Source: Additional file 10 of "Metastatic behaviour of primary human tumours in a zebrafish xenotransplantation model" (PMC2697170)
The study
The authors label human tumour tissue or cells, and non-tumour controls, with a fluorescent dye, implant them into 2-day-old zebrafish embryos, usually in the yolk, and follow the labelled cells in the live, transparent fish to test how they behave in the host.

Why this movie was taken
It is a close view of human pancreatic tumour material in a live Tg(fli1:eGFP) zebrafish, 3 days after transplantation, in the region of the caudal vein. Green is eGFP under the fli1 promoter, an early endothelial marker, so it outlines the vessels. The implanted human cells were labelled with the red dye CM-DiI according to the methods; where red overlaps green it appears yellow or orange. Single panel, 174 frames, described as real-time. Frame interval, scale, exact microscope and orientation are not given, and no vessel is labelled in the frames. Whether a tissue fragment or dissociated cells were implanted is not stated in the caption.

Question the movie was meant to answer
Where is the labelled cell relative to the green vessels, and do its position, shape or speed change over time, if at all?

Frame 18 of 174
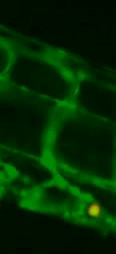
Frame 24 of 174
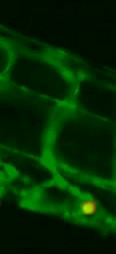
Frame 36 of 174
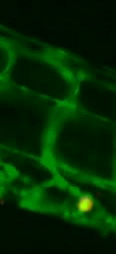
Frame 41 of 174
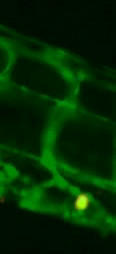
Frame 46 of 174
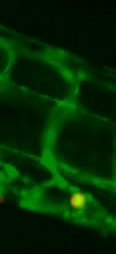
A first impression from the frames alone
The DiI rim may turn about once in one direction as the cell advances, so the cell may be rolling along or sheared near a dorsal surface. The notes explain each rim shift by endothelial overlap, but the order of the shifts is striking. The rim is dorsal near frame 18, trailing at 24-36, leading at 45-60, dorsal at 89-108 and trailing again at 118-140. The step from trailing to leading between 36 and 45 is poorly resolved, but a ventral route would make the whole sequence one sense of rotation. The rim stays dorsal through the stall near 90-101 and trailing through the stall after 118. The mild oval axis also appears to tilt the same way, from steep at 40-41 to oblique at 68-80 to shallower at 85, and this is less dependent on overlap. By geometry, a no-slip roll needs about 3.1 diameters of travel per turn; the notes' distances for about 36-134 add to roughly 3 diameters. The sense of rotation fits contact or shear on the dorsal side during headward travel. It could explain slow motion in the space where no side wall touches the cell. Overlap remains a strong rival because it also depends on position, and no dorsal contact is seen.

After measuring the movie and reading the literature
Apparent rolling of tumour cell is overlap artefact
In this one movie, the red edge that seems to travel around a tumour cell in a fish vein comes from the changing green vessel glow around it and a fixed colour misalignment, so it is not evidence that the cell rolls.

This rests on one cell in one movie; no other opened movie can test it. The rotation check was validated with JPEG-type, not MPEG, compression, and nothing here is three-dimensional.

The first reader saw the red, DiI-rich edge of a tumour cell change sides as it moved headward through the caudal vein and asked whether it was rolling. The side changes are real in the merged picture: dorsal at frame 18, trailing at 24-36, leading at 45-60, dorsal at 89-108, trailing at 118-140. The path over frames 36-134 is 3.3 diameters, close to one no-slip turn.

The rim is nevertheless not evidence of rolling. When the static vessel image is subtracted, as the reader proposed, the rim lies within 45 degrees of dorsal in 117 of 123 frames, against 38 of 123 before, and never in the ventral half. Background taken only from frames with the cell far away gives the same count. A simulated non-rotating round cell, with a constant red-green shift of about 0.6 pixel, predicts the raw rim to within 30 degrees in 122 of 123 frames. Adding a no-slip rotation improves the fit from 0.977 to 0.979. Vessel patches from 20-60 frames away fail. The doubtful step near frames 38-42 crosses dorsally, giving a net swing of about 24 degrees rather than a turn, although the rim is weak there and frame 39 is the model's one large miss.

Some measurements go the other way. A rotating vector alone, ignoring the vessels, fits the raw rim moderately well (0.475 at no-slip, 0.755 at 0.7 of no-slip), which is why the sequence looked like a turn. After subtraction a no-slip term still takes 13% of the small remaining variance, and offset wobble exceeds the simulated noise. A planted 0.6 pixel rotating mark was recovered (error 7-16 degrees), but a 0.3 pixel mark hidden under the fixed shift would be missed. A uniformly stained sphere could turn unseen.

The oval axis depends less on overlap. It tilts from about 66 to about 25-30 degrees over frames 40-85, elongated above the simulated limit in 27 of 46 frames but in 0 of 16 at 45-60. It does not continue afterwards, and its best rate is about one eighth of no-slip. Squeezing past the wall would explain it equally (inference). A faint red patch at frames 134-144 exaggerates the late trailing rim.

The paper says only 'slowly traversing'. Rolling measured with internal marks is known in vitro, and rolling red cells in this plexus. The finding is an overlap artefact; whether the cell turns is untested.

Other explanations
1. No-slip rolling in the image plane, revealed by a dye mark: below 3%. For: path of 3.3 diameters would give about one turn; a rotating vector alone fits the raw rim at R2 0.475, or 0.755 at 0.7 of no-slip. Against: background model reaches 0.977 and rotation adds 0.002; the subtracted rim is dorsal in 117 of 123 frames; oval axis best rate is about one eighth of no-slip.

2. Rolling of a uniformly labelled round cell, or one with a mark below about 0.3 px: not excluded, since it would be invisible here. No evidence for it; about 10-15%, inference only.

3. Slow tilt or deformation of a mildly oval cell, frames 36-85: about 50%. For: mean red and green axes agree (66/67 deg at 36-45; 37/32 at 60-80), elongation above the simulated round-cell limit in 27 of 46 frames. Against: 0 of 16 frames elongated at 45-60, channels disagree by over 30 deg in 9 of 46 frames, low-resolution MPEG, and axes after 86 that do not continue. Squeezing past the plexus wall and rounding up would look the same.

4. Colours recorded one after the other: would put the offset along travel. Heading is 123-201 deg, offset about 75 deg, and it persists in stalls. Unlikely as main cause.

5. A separate faint red object beside the cell at frames 134-144 exaggerates the late trailing rim and may affect the red axis. Minor contributor, identity unknown.

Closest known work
Nearest: PMC5349612 (opened, passages), rotation of rolling HL-60 cells on P-selectin by tracking internal dark-field spots. Same question of turn versus travel; it is in vitro with real internal marks, which this movie lacks.
PMC5054008 (opened, passages): red blood cells in the zebrafish caudal vein plexus, including wall attachment and subsequent rolling. Same vessel bed, different cell.
PMC8222393 (opened, passages): tumour cell arrest and extravasation in the zebrafish caudal plexus; no rotation in the passages read.
PMC4322988 (abstract only): circulating prostate cancer cells roll in an E-selectin device.
What is left as new: nothing biological; only a worked demonstration that this rim is overlap.

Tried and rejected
Ventral route for the trailing-to-leading step: not seen; the measured rim crosses dorsally, but weakly. Rotating component of the centroid offset at any rate up to twice no-slip, either sense: at most 0.13 px. Axis turning at no-slip rate: order 0.36 and 0.33 (red), 0.02 and 0.08 (green), against 0.56-0.58 for a static axis; red alone is not decisive. Limit: in simulation a 0.3 px rotating offset under the fixed shift does not turn the total angle, and a 0.6 px one under it gives angle errors of 56-59 deg, though it widens the offset SD to 0.35-0.43 px against 0.24/0.18 observed.

